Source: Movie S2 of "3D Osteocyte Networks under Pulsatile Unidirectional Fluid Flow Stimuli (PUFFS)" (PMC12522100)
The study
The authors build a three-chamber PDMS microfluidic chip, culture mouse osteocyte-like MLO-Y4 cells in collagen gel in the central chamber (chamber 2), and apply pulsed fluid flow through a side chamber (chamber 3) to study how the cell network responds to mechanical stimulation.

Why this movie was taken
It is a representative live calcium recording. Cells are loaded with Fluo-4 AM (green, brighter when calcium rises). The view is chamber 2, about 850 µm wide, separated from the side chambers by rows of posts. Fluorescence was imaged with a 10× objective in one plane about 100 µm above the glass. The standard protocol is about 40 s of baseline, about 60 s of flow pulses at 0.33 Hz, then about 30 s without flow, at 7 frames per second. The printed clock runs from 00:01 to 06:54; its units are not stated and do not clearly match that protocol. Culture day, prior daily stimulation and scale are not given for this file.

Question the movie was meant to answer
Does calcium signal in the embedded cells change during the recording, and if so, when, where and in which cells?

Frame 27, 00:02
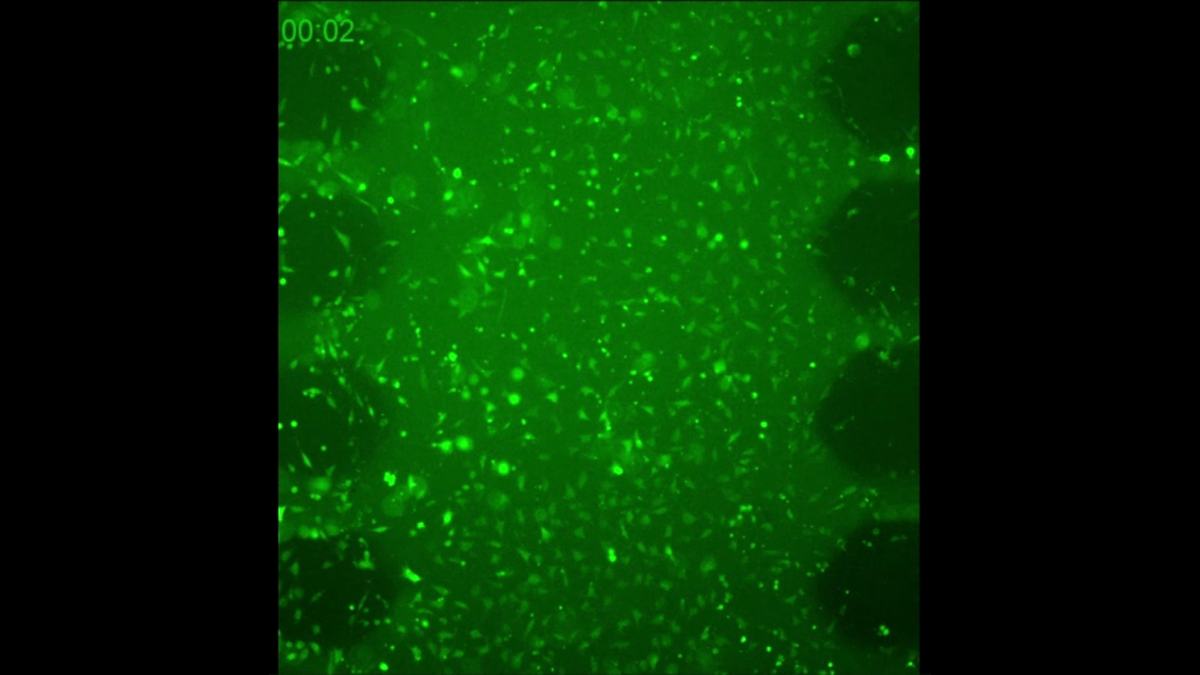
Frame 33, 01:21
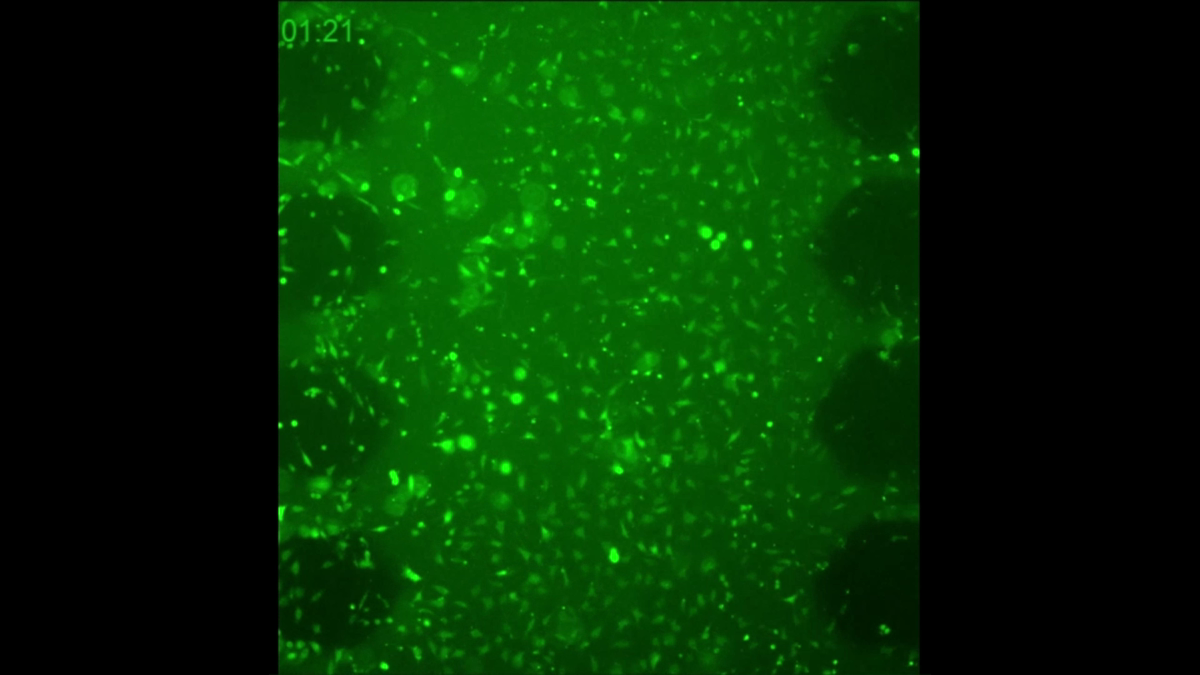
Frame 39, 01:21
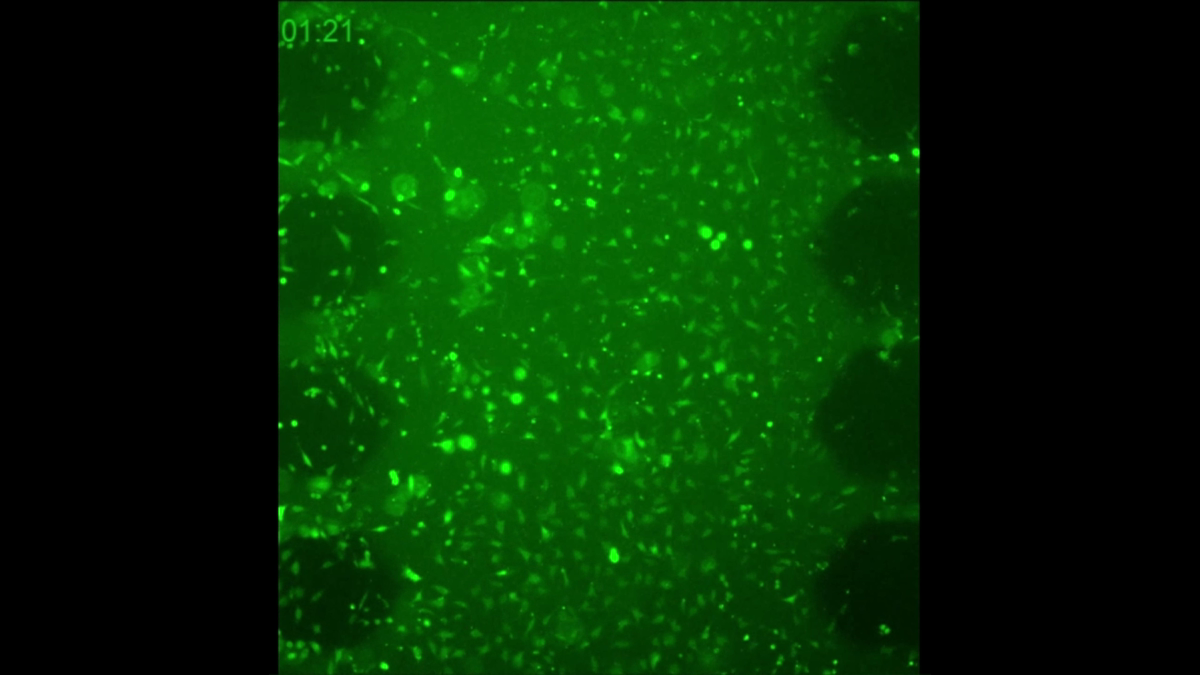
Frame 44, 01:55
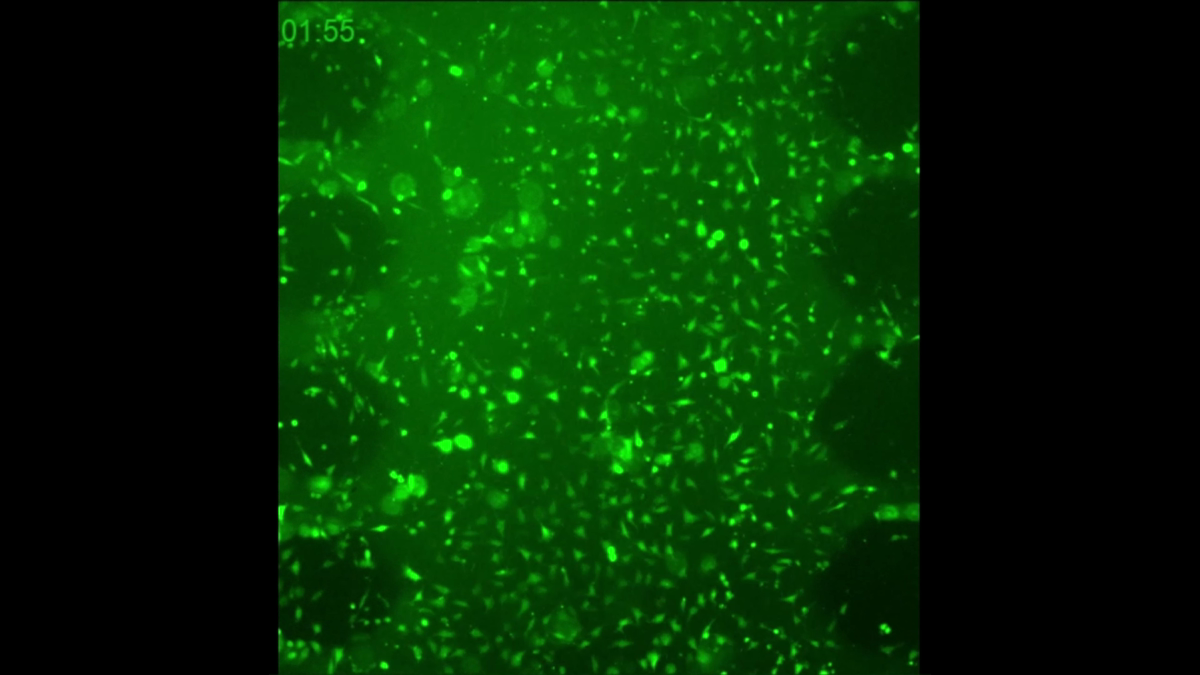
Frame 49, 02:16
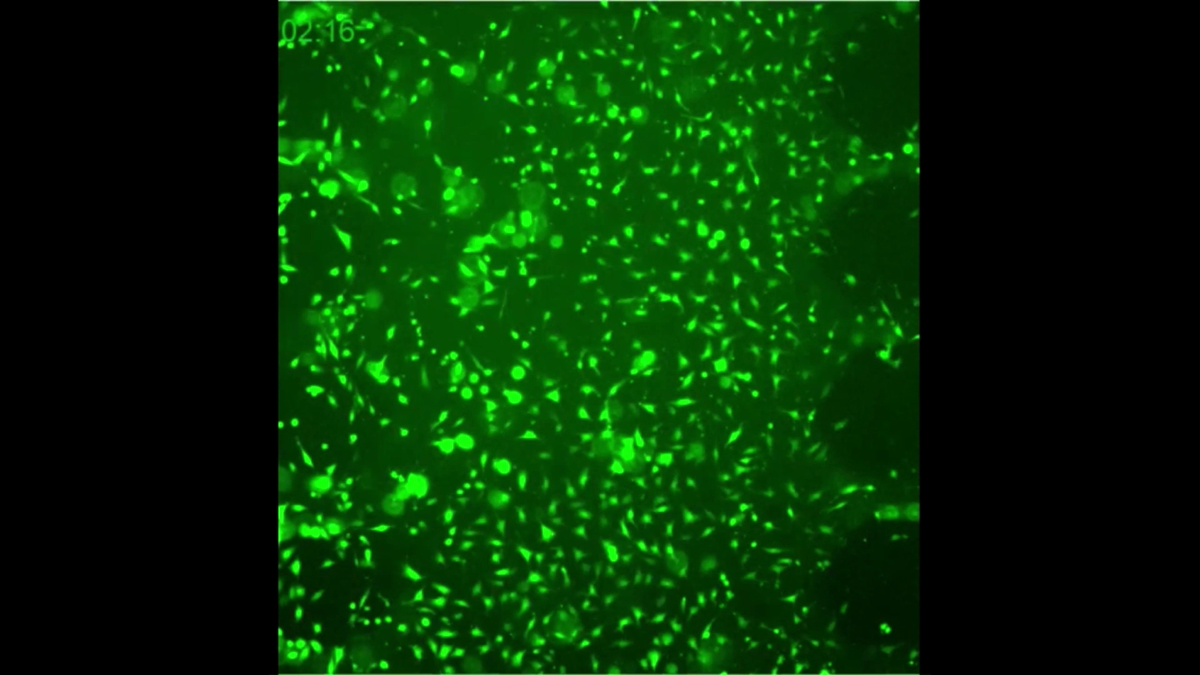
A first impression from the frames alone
Calcium rise crosses the network as an ordered front from one side. Frames: cells beside the sparser posts at least double their Fluo-4 signal in the first 01:55 picture. The middle follows in the second 01:55 picture and the denser-post cells are last, by 02:16. Simultaneous pressure on a stiff gel should not produce this order. Established: free diffusion of a molecule the size of ATP across about 850 µm takes many minutes. Inference: if the clock reads minutes:seconds, the whole rise falls within about 55 s (01:21 to 02:16). Passive diffusion from one edge is then too slow, leaving convected fluid, travelling strain or regenerative ATP/connexin relay. The clock units are unstated, so this argument is conditional.

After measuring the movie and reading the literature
Cell signal follows a fading edge across gel
In one recording, bone-like cells in a gel light up in order from the side where fluid is pulsed in, as the authors already report, and the glow between the cells also fades along an edge that is ahead of them, which may mean that incoming fluid is replacing the old fluid.

What causes the calcium order cannot be decided from this file: there is no raw stack, blocker movie, dye-matched perfusate or reversed flow. The one available test of a local fluid cause came out against it (partial r 0.09 after removing position, n=350).

The ordered rise itself is real, and it is the paper's own claim. The text says the signal runs from chamber 3 to chamber 1, and the caption says right to left. The file holds about 17 distinct pictures. Across 628 usable cells, half-rise comes earlier nearer the right-hand posts (rho -0.56) with no dependence on vertical position. At the first 01:55 picture 29 of 32 cells in the rightmost strip and 68 of 97 in the next are past half-rise, falling to 12-20 of 72-97 in the four left strips (raw brightness). The order is therefore a gradient in the right half; the left half follows almost together by the next picture. Movement is 1.3 px or less.

What the authors do not discuss is the glow between cells. At the first 01:55 picture the central gel drops to 0.85 while the upper-left gel stays at 0.99; at the next, the upper-left drops to 0.79 and the centre holds. The clearing edge lies beyond the cell edge in 6 of 6 bands, clearly in 5, with three different cell-free masks. An obvious reading is fluid pushing fluorescent medium out of the gel: dye was loaded through the side chambers and Methods describe no wash, though Results do.

Limits are real. A general fade is also present: at frame 33 even the posts and far-left gel dim, and posts lose 30-37% by the end. The right strip never shows a deep drop, so the edge is not seen entering. At a stricter clearing threshold the lead is not secure in every band. Fluid exchange is inferred.

Travelling strain is unlikely: beads near and far move within the same frame, in a cell-free gel. Relay and a graded mechanical dose both remain open. The blocker data count oscillating cells rather than front order, and at 1.66 Hz the blocker had little effect in dynamic chips. The first reader's timing argument depends on a clock that shows 01:55 for two very different pictures; Fig. 8A times still make diffusion too slow, but no speed should be quoted.

The authors could settle this on their 7 fps data by plotting background and cell onset together.

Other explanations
1. Network relay by Cx43 or released ATP (the authors' reading), about 30%. For: the ordered rise; GAP26 lowers oscillating cells at 0.33 Hz. Against or silent: those data count oscillating cells, not front order; at 1.66 Hz blocking did not greatly reduce responses in dynamic chips (Fig. 10D); regional comparison under GAP26 was abandoned.
2. Graded mechanical dose, nearest cells crossing threshold first, about 30%. For: modelled stress 56 to 11 kPa; bead displacement range about 6 px proximal against 3 px distal; flat order in the left half. Against: left cells end with similar rises (2.97 against 4.04 fold).
3. Travelling strain, under 5%: beads near and far move together within one frame (r=0.97 position, 0.99 step, lag 0); cell-free gel, one movie.
4. Passive diffusion from the edge, under 5%, conditional on Fig. 8A times.
5. Contrast, bleaching, drift or subtraction artefact for the cell order, under 5%: raw values agree, shifts are small. Subtracting a falling background does inflate fold changes (raw 1.5-1.6 against 3-4 fold).

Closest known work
Nearest: PMC12522100 (source, opened): the same ordered calcium rise in the same movie, read as network propagation. What is left as new is only the clearing edge in the background and the rival it raises.
PMC7323988 (opened): osteocytes nearer a local shear source respond earlier; 2D, no through-flow.
PMC5640625 (opened): astrocyte waves by gap junction, then ATP diffusion; no imposed flow.
PMC8969162 (opened): dye imaging of interstitial flow in artery wall; same tracer idea, no calcium.
PMC12649886 (opened): shear-evoked calcium in 3D osteocyte scaffolds; no spatial front in passages read.
PMC6190056 (abstract only): separates shear from ATP in endothelial calcium. PMC5874059 (abstract only): advected signal shapes wave speed in Dictyostelium.

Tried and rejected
Front speed and square-root-of-time test: not possible (three useful pictures, inconsistent clock). Cell-by-cell dependence on local clearing after removing x: came out against (partial r=0.09); within narrow strips only two of five showed a weak link (rho 0.18 and 0.25). Recovery order: weak (rho -0.17). Travelling strain: no lag. Drift and display scaling for the order: rejected. My earlier wording that posts 'barely change throughout' was too strong; they fade by 30-37% over the whole movie and only the step-to-step change is small.

